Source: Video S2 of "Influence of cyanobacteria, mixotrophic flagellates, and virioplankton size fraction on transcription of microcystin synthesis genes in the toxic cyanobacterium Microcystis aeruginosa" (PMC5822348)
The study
The authors grow the toxic cyanobacterium M. aeruginosa (strain SAG14.85) with other microorganisms or with filtered lake water, and measure transcripts of two microcystin synthesis genes by RT-qPCR. One partner is the unicellular mixotrophic flagellate Ochromonas danica (SAG933-7), chosen as a phytoplankton grazer.

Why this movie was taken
It shows O. danica in Ochromonas medium after two days of coculture with M. aeruginosa as potential prey; a companion movie shows O. danica without prey. Both strains grow as single cells. The image looks like ordinary transmitted-light colour microscopy; no fluorescent marker or stain is mentioned, so colours should be those of the cells and the optics. Single panel with black borders. The first and last frames differ in framing and background, so there may be more than one clip (unsure). No clock or scale bar is visible in these frames; frame interval, playback speed and magnification are not given.

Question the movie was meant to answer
How do O. danica cells move and behave when M. aeruginosa cells are present, and what do the surrounding cells do?

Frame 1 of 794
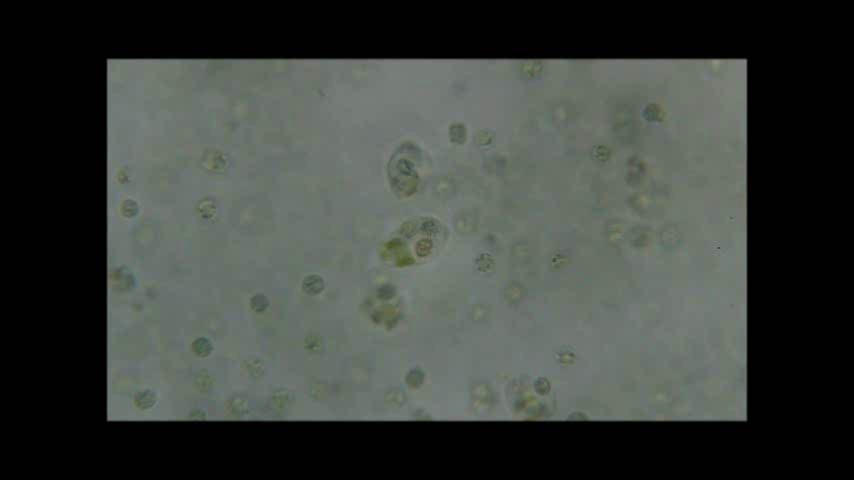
Two single-celled organisms share this medium: the flagellate *Ochromonas danica*, the larger cells, and *Microcystis aeruginosa*, the many small spheres around them. *O. danica* photosynthesises with its chloroplast but also eats. In *Ochromonas* generally, a long, hairy flagellum draws water toward the cell's front, where trapped prey is engulfed into a food vacuole and digested. *Microcystis* has no flagella, so it can only drift, and it may carry microcystin, whose role against grazers is debated. The movie asks how the flagellates behave among this prey; the wider study asks whether their presence alters transcription of toxin genes.

After two days together, grazing has probably already happened. The central flagellate holds a strongly pigmented chloroplast at one end and several round inclusions elsewhere. One, about the size of a *Microcystis* cell, sits in a clear rim and differs in tint from the free cells, as expected of prey in a food vacuole whose pigments are breaking down. The flagellate above it also contains a rounded body. In the two lower flagellates, a prey-sized sphere overlaps the cell, but could be inside it, attached, or merely at another depth. Many *Microcystis* remain free, some granular, so prey is not exhausted. Flagella are not resolved, and one frame cannot show swimming or uptake.

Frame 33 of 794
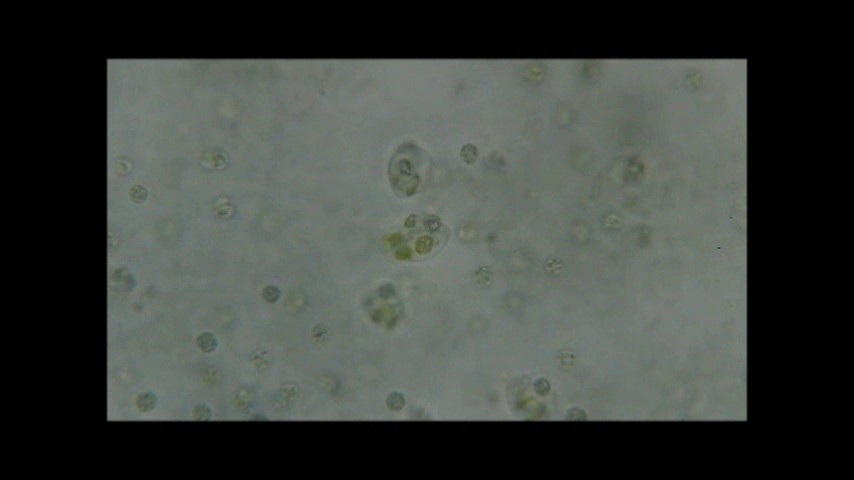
The flagellates hold their positions while the *Microcystis* around them are carried along, so the motion is in the water rather than in swimming grazers. Neighbouring *Microcystis* travel in different directions and at different speeds: most on the left edge inward, one below the group away from it, others hardly at all. That fits local currents better than one uniform drift, and beating flagella on near-stationary *Ochromonas* probably contribute, though no flagellum is resolved and convection remains possible. One *Microcystis* left of the group moves quickly toward the gap between the central and next-lower flagellates, then is lost from focus. A blurred body appears there afterward and lingers, possibly the same cell, but no capture is visible.

The prey-sized spheres overlapping the two lower flagellates stay in place while many free cells shift, which favours their being attached or ingested over chance overlap. Inside the central flagellate, the round inclusions persist; the slightly altered outlines of these and the chloroplast could reflect small cell rotation or internal movement, but not visible digestion.

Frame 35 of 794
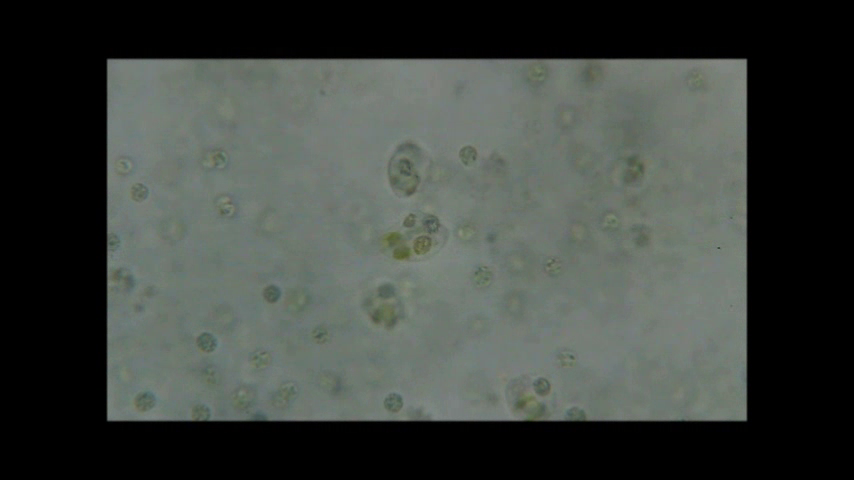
The flagellates are still holding station while water moves past them, and over these two frames nothing is captured or released. *Microcystis* to the left edge inward, and several to the right at the level of the central flagellate also creep toward the group, whereas cells farther up on the right move away and one below the group continues outward. This inflow on some paths and outflow on others strengthens the case for a local circulating current, such as beating flagella could drive, over uniform drift. The shifts are small, however, and the flagella remain unresolved.

The central *Ochromonas* moves very slightly, and its three round inclusions travel with its chloroplast, whose two pigmented patches are probably the lobes of a single plastid. That shared motion supports the inclusions being inside the cell. The largest is browner than the free *Microcystis* and still granular, and the others differ in tint and size, so they may be meals at different stages of digestion, though storage vacuoles are also possible.

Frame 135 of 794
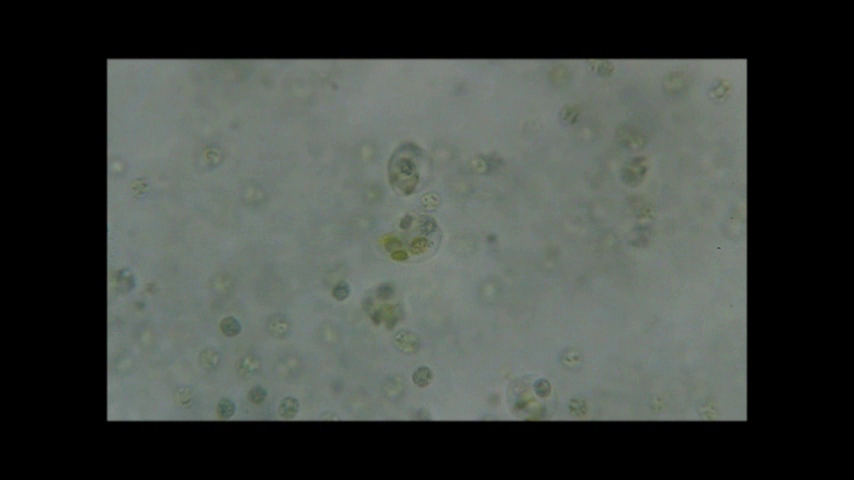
The *Ochromonas* are still holding station, and moving water brings *Microcystis* close to them without any being taken. A cell left of the flagellate just below the central one creeps inward for most of the interval, covers more ground in about ten frames than it had in the previous twenty, then slows again and starts to sink, stopping roughly one *Microcystis* diameter short of that flagellate. It also darkens, so it has probably changed depth and passed briefly through faster flow. Another *Microcystis* rises from below the group toward the same flagellate, and a blurred one climbs quickly past the side of the upper flagellate. Such uneven, local motion fits a flagellar current better than uniform drift, but convection is not excluded.

A further *Microcystis* sharpens gradually into view between the upper and central flagellates and barely shifts sideways as it does so, while other free cells keep drifting. It may be adhering to one of them, a possible first step in feeding, or simply sitting in slack water. No cup forms around it, and no engulfment is visible.

The central *Ochromonas* looks rounder and its chloroplast lobes more separate, which suits slight rotation or a change of shape. Its three inclusions persist, so digestion or release is not evident.

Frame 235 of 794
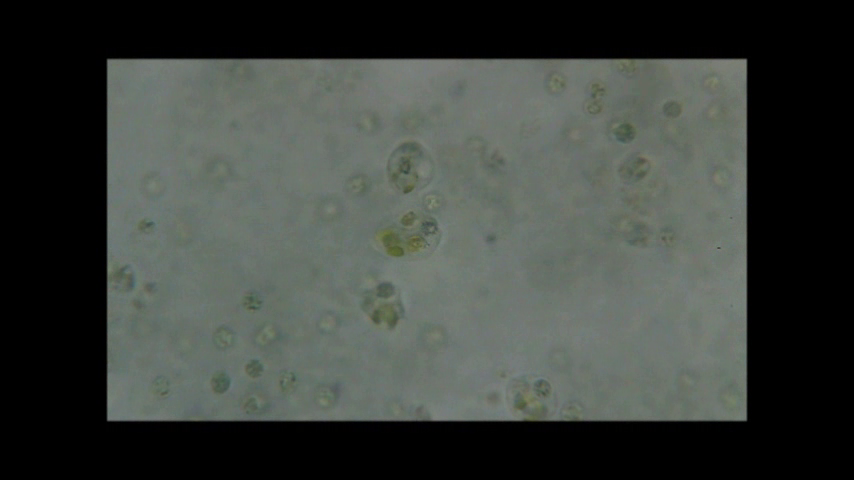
The *Ochromonas* stay in place and appear to keep water circulating, but proximity does not become capture. The *Microcystis* that had come up beside the lower flagellate backs off slightly in the first part of the interval, then sinks slowly past it, paling as it goes, probably by changing depth. The one that had risen to just beneath that flagellate also pales and fades from view, with no sign of uptake. Another *Microcystis* runs along the side of the upper flagellate and away, and a second later appears on nearly the same path. Such repeated routes past stationary cells fit a sustained flagellar current, though convection could also do this.

The *Microcystis* between the upper and central flagellates still barely moves, which favours adhesion over slack water; no engulfment is visible. The upper *Ochromonas* now looks rounder, with a broad clear region beside its granular body, from rotation, a focus shift or a large vacuole; in *Ochromonas* a storage vacuole can fill much of the cell. The inclusions of the central cell and the spheres on the two lower ones persist, so no release is evident.

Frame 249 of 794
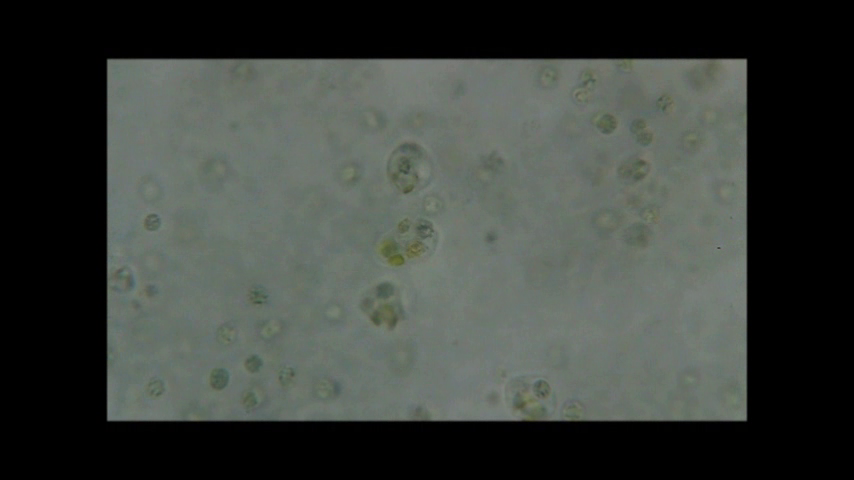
The *Ochromonas* still hold station while water draws *Microcystis* inward from both sides, and no capture is visible. On the right, two joined *Microcystis* come into focus from another depth, turn as a unit, and travel slightly toward the flagellates. Moving together suggests real attachment rather than overlap; because this strain grows as single cells, they are probably daughters that have just divided, though two adhering cells would look alike. If so, the prey may still be growing despite grazing. Their turning suits shear in the flow, since *Microcystis* cannot swim.

Just below the pair, a larger oval body with two pigmented lobes stays put while neighbours drift, so it may be another *Ochromonas*, poorly focused.

The central *Ochromonas* rotates slightly, its plastid lobes and inclusions shifting together, which again places them inside it. The *Microcystis* above it hardly follows, weakening the case for firm attachment to this cell; attachment to the upper flagellate or slack water remains possible.

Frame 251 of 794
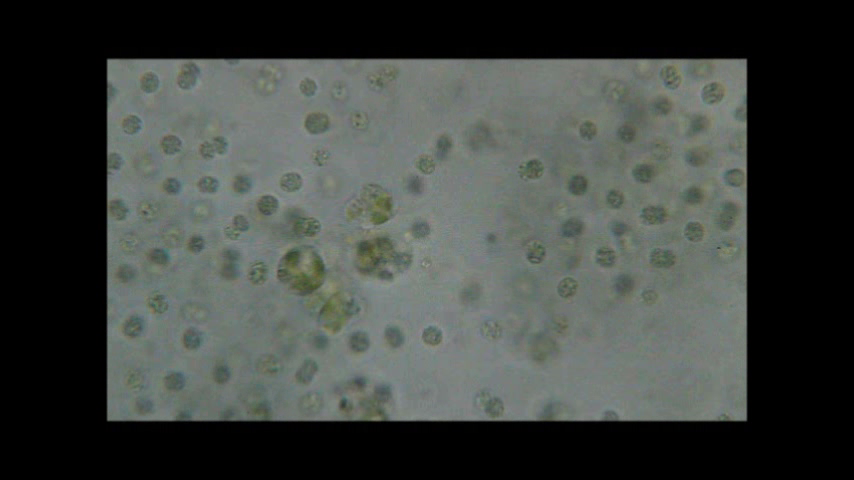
The movie has cut to another group of *Ochromonas*, so the sudden crowd of *Microcystis* is not growth or inflow, and the earlier cells can no longer be followed. Here at least four flagellates sit close together, and free *Microcystis* are far more numerous, so prey remains abundant in this patch after two days.

The flagellates differ in contents. The leftmost is round, with its plastid curving around a clear region, probably a vacuole, and no prey-sized inclusion is obvious. A dark body about half the width of a *Microcystis* sits at its outer edge; it could be shrunken prey, an eyespot or something stuck to the surface. Its neighbour to the right is packed with dark, granular bodies, some near *Microcystis* size, as expected of a cell with several food vacuoles, although attached prey could look similar. Such variation suggests uneven recent feeding.

Several *Microcystis* are in pairs, some pressed together, which supports my earlier suggestion of recent division. The water right of the group holds fewer *Microcystis*; grazing or a feeding current could clear it, but one frame cannot distinguish these from chance patchiness.

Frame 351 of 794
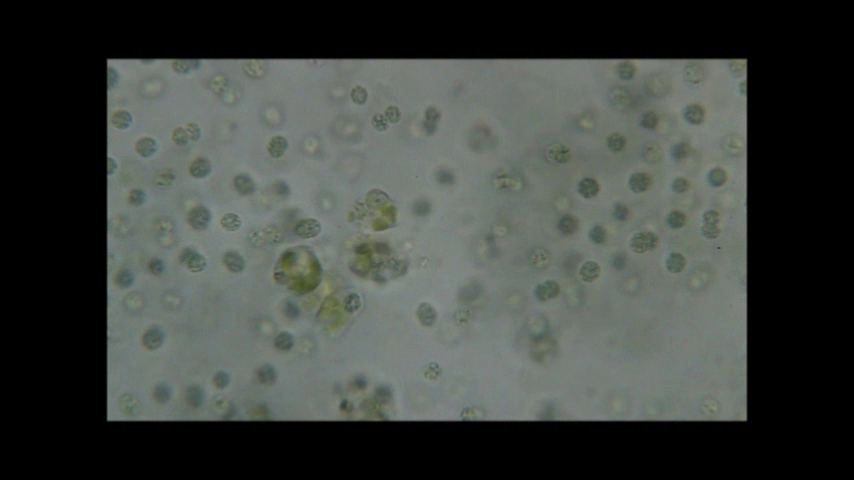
These *Ochromonas* hold their positions but keep the water circulating, probably by beating flagella too fine to resolve. Beside the round flagellate, *Microcystis* arriving from above pass quickly through the narrow space next to it, then swing away from the group and slow with distance; others are carried downward past it. On the opposite side, a joined pair descends and then curves inward while cells above it creep outward, a second loop. An out-of-focus pigmented body sits still below that loop and may be another *Ochromonas* helping to drive it. Fast flow near grazers and looping paths fit feeding currents better than uniform drift, though convection could contribute.

Most *Microcystis* pass uncaptured, but a few stay. One oval cell beside the round flagellate remains with an out-of-focus body while neighbours stream past, suggesting adhesion or capture. Another lies at the edge of the lower flagellate, within what appears to be its clear margin; it may be held or already enclosed, but no engulfment is visible. Late in the interval a third rises from below and comes to rest, blurred, in the corner between the round and lower flagellates.

Several pairs drift as units, supporting true attachment, probably after division. The packed flagellate retains its dark bodies, so no release is evident.

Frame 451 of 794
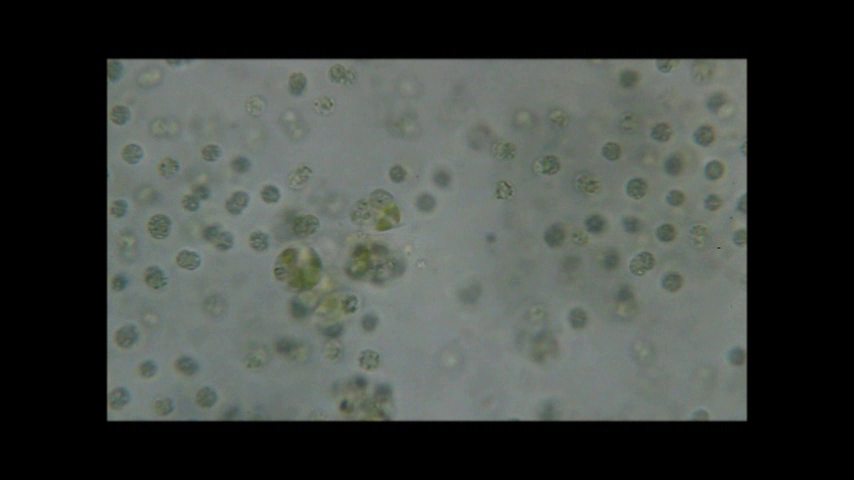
The grazers keep stirring the water, and on the side of the round *Ochromonas* the flow now shows a consistent pattern. *Microcystis*, single or paired, drift down from above toward this cell, turn before reaching it and are carried away. Others emerge beside its edge, one after another, and recede along nearly the same path, blurring as they change depth. Below the group, two more slide close beneath the lower flagellate in succession, the first going on toward open water. Such repeated paths near fixed cells strengthen the case for a sustained flagellar current, though no flagellum is resolved.

Some *Microcystis* do stop. The oval cell beside the round flagellate and the blurred one in the corner between the round and lower flagellates have stayed put throughout, so they may be held. The lower flagellate turns and shortens, and the sphere at its edge keeps its place within the cell outline, which favours held or ingested prey over chance overlap. But a *Microcystis* also settles just above the upper flagellate, near two others that have barely moved, with no evident contact. Staying still alone is therefore weak evidence of capture, because cells may also stick to the glass or sit in slack water.

The upper flagellate's large round inclusion loses its outline in the first part of the interval and is distinct again at the end, so rotation or focus, not digestion, probably explains the change. No engulfment or release is visible.

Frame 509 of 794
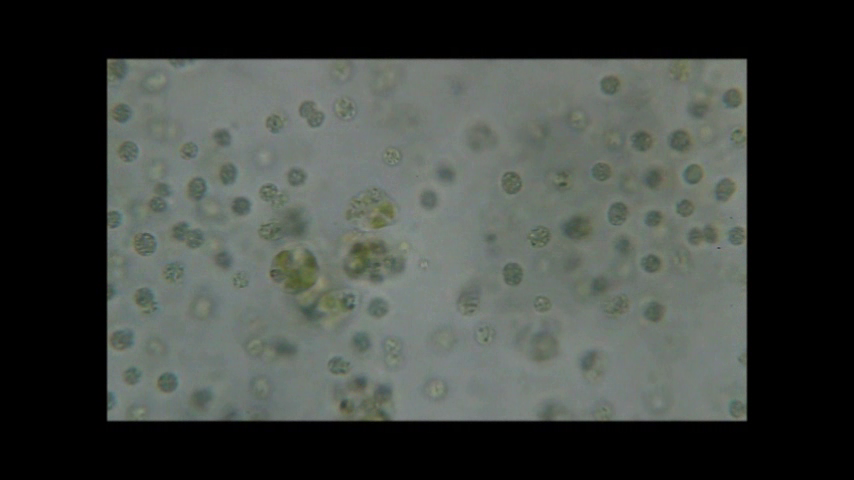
The *Ochromonas* keep circulating the water, and some *Microcystis* that looked held now leave. The oval cell beside the round flagellate seems to slide slowly across its blurred companion, then part from it more quickly and move outward. It was therefore weakly attached at most, or lingering in slack water. The cell just above the upper flagellate also moves away slowly and pales, probably by changing depth.

Near the round flagellate, *Microcystis* still peel away in succession along similar outward paths. Beneath the lower flagellate, another emerges from the cell's edge and follows an earlier one away, while across the open water a third creeps inward. Outflow close to several grazers fits flagellar pumping, though convection is not excluded.

Two cells stay against the flagellates. The body at the lower flagellate's edge remains the best candidate for held or ingested prey. The blurred *Microcystis* wedged between that flagellate and the round one also keeps its place while others stream past below; it could be stuck to either cell, to the glass, or in sheltered water. The upper *Ochromonas* again loses its distinct round inclusion in a granular dome; because the same body faded and came back before, rotation or focus is more likely than digestion, and nothing is seen expelled.

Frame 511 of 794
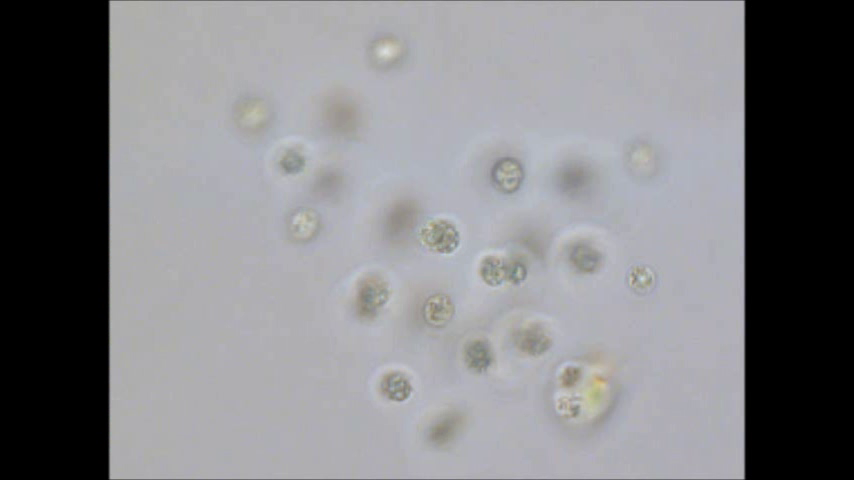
The movie has cut to a third group, so the thinner *Microcystis* population is not evidence of grazing, and the cell held at the lower flagellate's edge can no longer be followed.

Here a single recognisable *Ochromonas* lies at the margin of a loose cluster of *Microcystis*. It seems to carry two granular bodies on one side, with its pigmented plastid on the other. Both bodies are slightly smaller than most free *Microcystis* and unlike each other, one dense and browner, the other paler and coarsely granular. Two prey in food vacuoles at different stages of digestion would look like this, but attached cells or overlap in depth would too; shared movement with the plastid would separate these. A small patch of different tint beside the plastid could be the eyespot, or colour fringing.

One *Microcystis* pair touches, but its members look unequal, so division is less certain than adhesion or tilt. One frame cannot show whether this grazer drives a current.

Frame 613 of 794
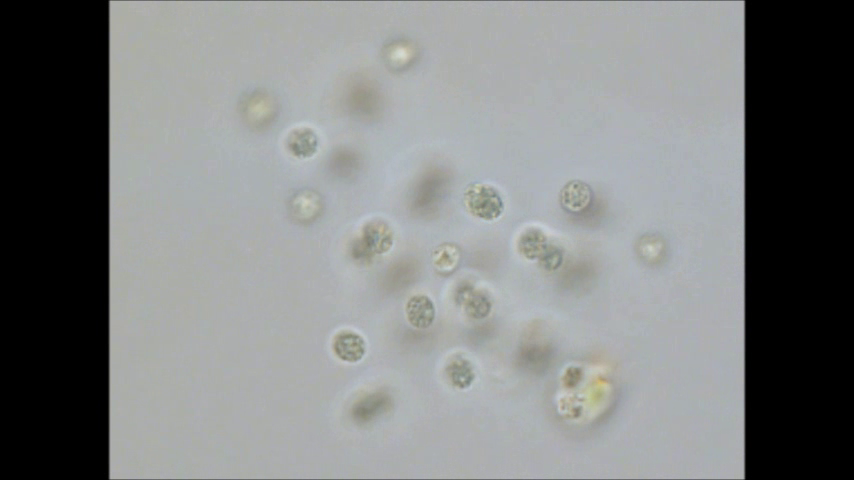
This single *Ochromonas* holds station and drives a circulating current, the clearest case yet. *Microcystis* cells come down toward it one after another, speed up sharply beside it, then leave on the opposite side and slow with distance. One drifts gradually, covers several times more ground in a single step as it reaches the flagellate, then slows again. Beyond that, cells climb and others move back across toward the inflow, so the loose cluster is largely prey riding a loop rather than a stuck colony. Flow fastest at the grazer makes convection unlikely as the main cause; the beating flagellum, still unresolved, is the probable pump. Pumping without moving off suggests the flagellate is anchored. In other work, most flagellates of its wider group, the stramenopiles, attach when feeding, so that the flagellum that would pull a free cell along draws water to it instead; flagellates may attach directly or by a stalk [PMC12423646].

No passing cell is captured. The two granular bodies stay put while free cells sweep past, which favours ingested or attached prey over chance overlap. The unequal *Microcystis* pair travels and turns together, supporting true attachment.

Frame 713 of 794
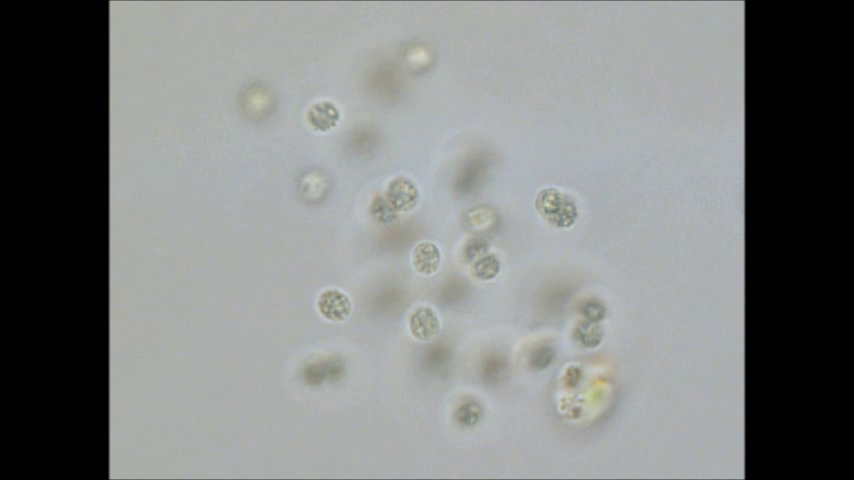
The tethered *Ochromonas* keeps pumping water, bringing *Microcystis* right up to itself but retaining none. Three single cells come down in succession, cover by far the most ground in the step that carries them to the flagellate, then leave on its opposite side, each step shorter than the last. One briefly overlaps the upper granular body before reappearing beyond it, so it either passed at another depth or brushed the grazer and was let go. Missed encounters, prey too large to handle easily, or a full cell could explain this; the frames cannot choose between them. Both granular bodies persist unchanged.

A joined pair drifts the same way, speeds up and swings sharply around just above the flagellate without separating, so its attachment withstands the shear there. The large oval *Microcystis* higher up turns as it drifts, revealing two lobes: probably a late-dividing cell or daughters seen from a new angle, not division happening now. The outgoing cells farther away still climb slowly back, keeping the loop supplied.

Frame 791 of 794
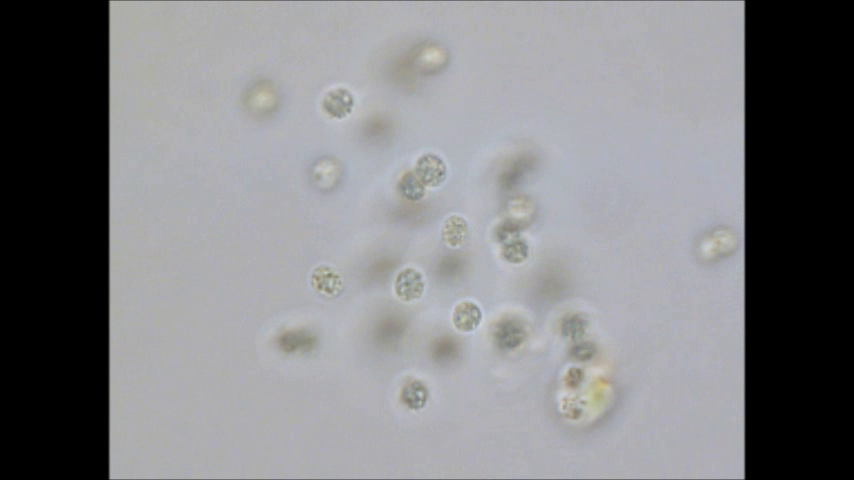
The *Ochromonas* goes on pumping water without moving off, and the flow turns and carries away *Microcystis* without the grazer retaining any. The pair above the flagellate swings to its far side, turns almost end-on so that it looks like one cell, and moves away more slowly. The two-lobed *Microcystis* descends with lengthening steps and makes its largest in the last one, ending just above the grazer. As it turns, the lobes separate into two clear outlines, which favours two joined cells, probably daughters, over one oval cell. A pale, out-of-focus pair enters from open water on the inflow side and creeps inward, so the current's reach probably extends well beyond the cluster, while cells on the far side climb slowly and others cross back toward the inflow.

The two granular bodies stay with the plastid, unchanged, and remain possible earlier meals. The movie strongly supports sustained pumping among plentiful prey, but shows no engulfment and cannot reveal toxin-gene responses.

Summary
*Ochromonas* is a mixotroph: it photosynthesises but also eats. In other work, feeding stramenopile flagellates, its wider group, mostly attach to a surface, and the hairy flagellum then draws water and prey toward the cell [PMC12423646]; prey is engulfed into food vacuoles. *Microcystis* cannot swim, so flow carries it. The movie joins three clips; times are frame numbers because no clock is shown.

In frames 1–249, several flagellates held station while *Microcystis* moved past in different directions. The central cell's inclusions shifted together with its plastid, so they were probably internal, perhaps meals. In frames 251–509, another group sat among denser prey. *Microcystis* followed repeated curved paths near the flagellates; one that seemed held left by frame 509, another stayed wedged between two flagellates, and a sphere in the lower flagellate kept its place as that cell turned. In frames 511–794, one *Ochromonas* stayed put as *Microcystis* approached, sped up beside it, left on the opposite side and partly circled back. A beating flagellum, though unresolved, best explains this loop. No engulfment, digestion or release was visible.

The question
With prey present, the followed *Ochromonas* stayed in place rather than swimming, and apparently drove feeding currents. Frames 511–791 show this best; frames 251–509 support it, and frames 1–249 are weaker because convection could contribute there. The authors' legend agrees: *O. danica* attached to the substratum and made a current in which *Microcystis* spin. *Microcystis* drifted, accelerated near grazers and mostly escaped; some joined pairs stayed together through the flow. A few lingered beside flagellates, but one later left, so lingering does not prove capture. Inclusions (frames 1, 135, 511, 791) suggest earlier feeding without proving it.

In the prey-free companion, about a dozen *Ochromonas* swim in view at any time, which fits a switch from swimming to attached pumping when prey is present. But roughly as many cells there stay put, so settling does not require prey, and without drifting prey nothing marks whether those cells pump. One field of each condition cannot prove that prey caused the change, and neither movie reports any transcriptional response.

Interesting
First, *Ochromonas* pumps without being pushed away. I am confident of pumping and, with the legend, fairly confident of anchorage; how it is anchored is not visible. High-speed phase contrast could reveal flagellum and attachment; tracer beads, with and without prey, would show whether settled cells pump only when food is near and would control for convection.

Second, in the last clip many *Microcystis* reach the grazer but none is retained, although it carries two possible meals. A close relative, *Poterioochromonas malhamensis*, grazes *Microcystis* strongly and degrades microcystin [PMC10582637], so inedibility is not the obvious answer. This cell may be full, reject this prey or miss it; passage at another depth is also possible. I am unsure. Starved and fed flagellates could be offered toxic, non-toxic and size-matched prey, with cyanobacterial autofluorescence followed in three dimensions to count contacts, captures and rejections.

Third, *Microcystis* pairs turn as units, even in fast flow. Attachment is likely; recent division is plausible, adhesion possible. Persistent growth under grazing, or grazer-induced pairing, would be interesting. Time-lapse and pair counts with and without *Ochromonas* would distinguish these.

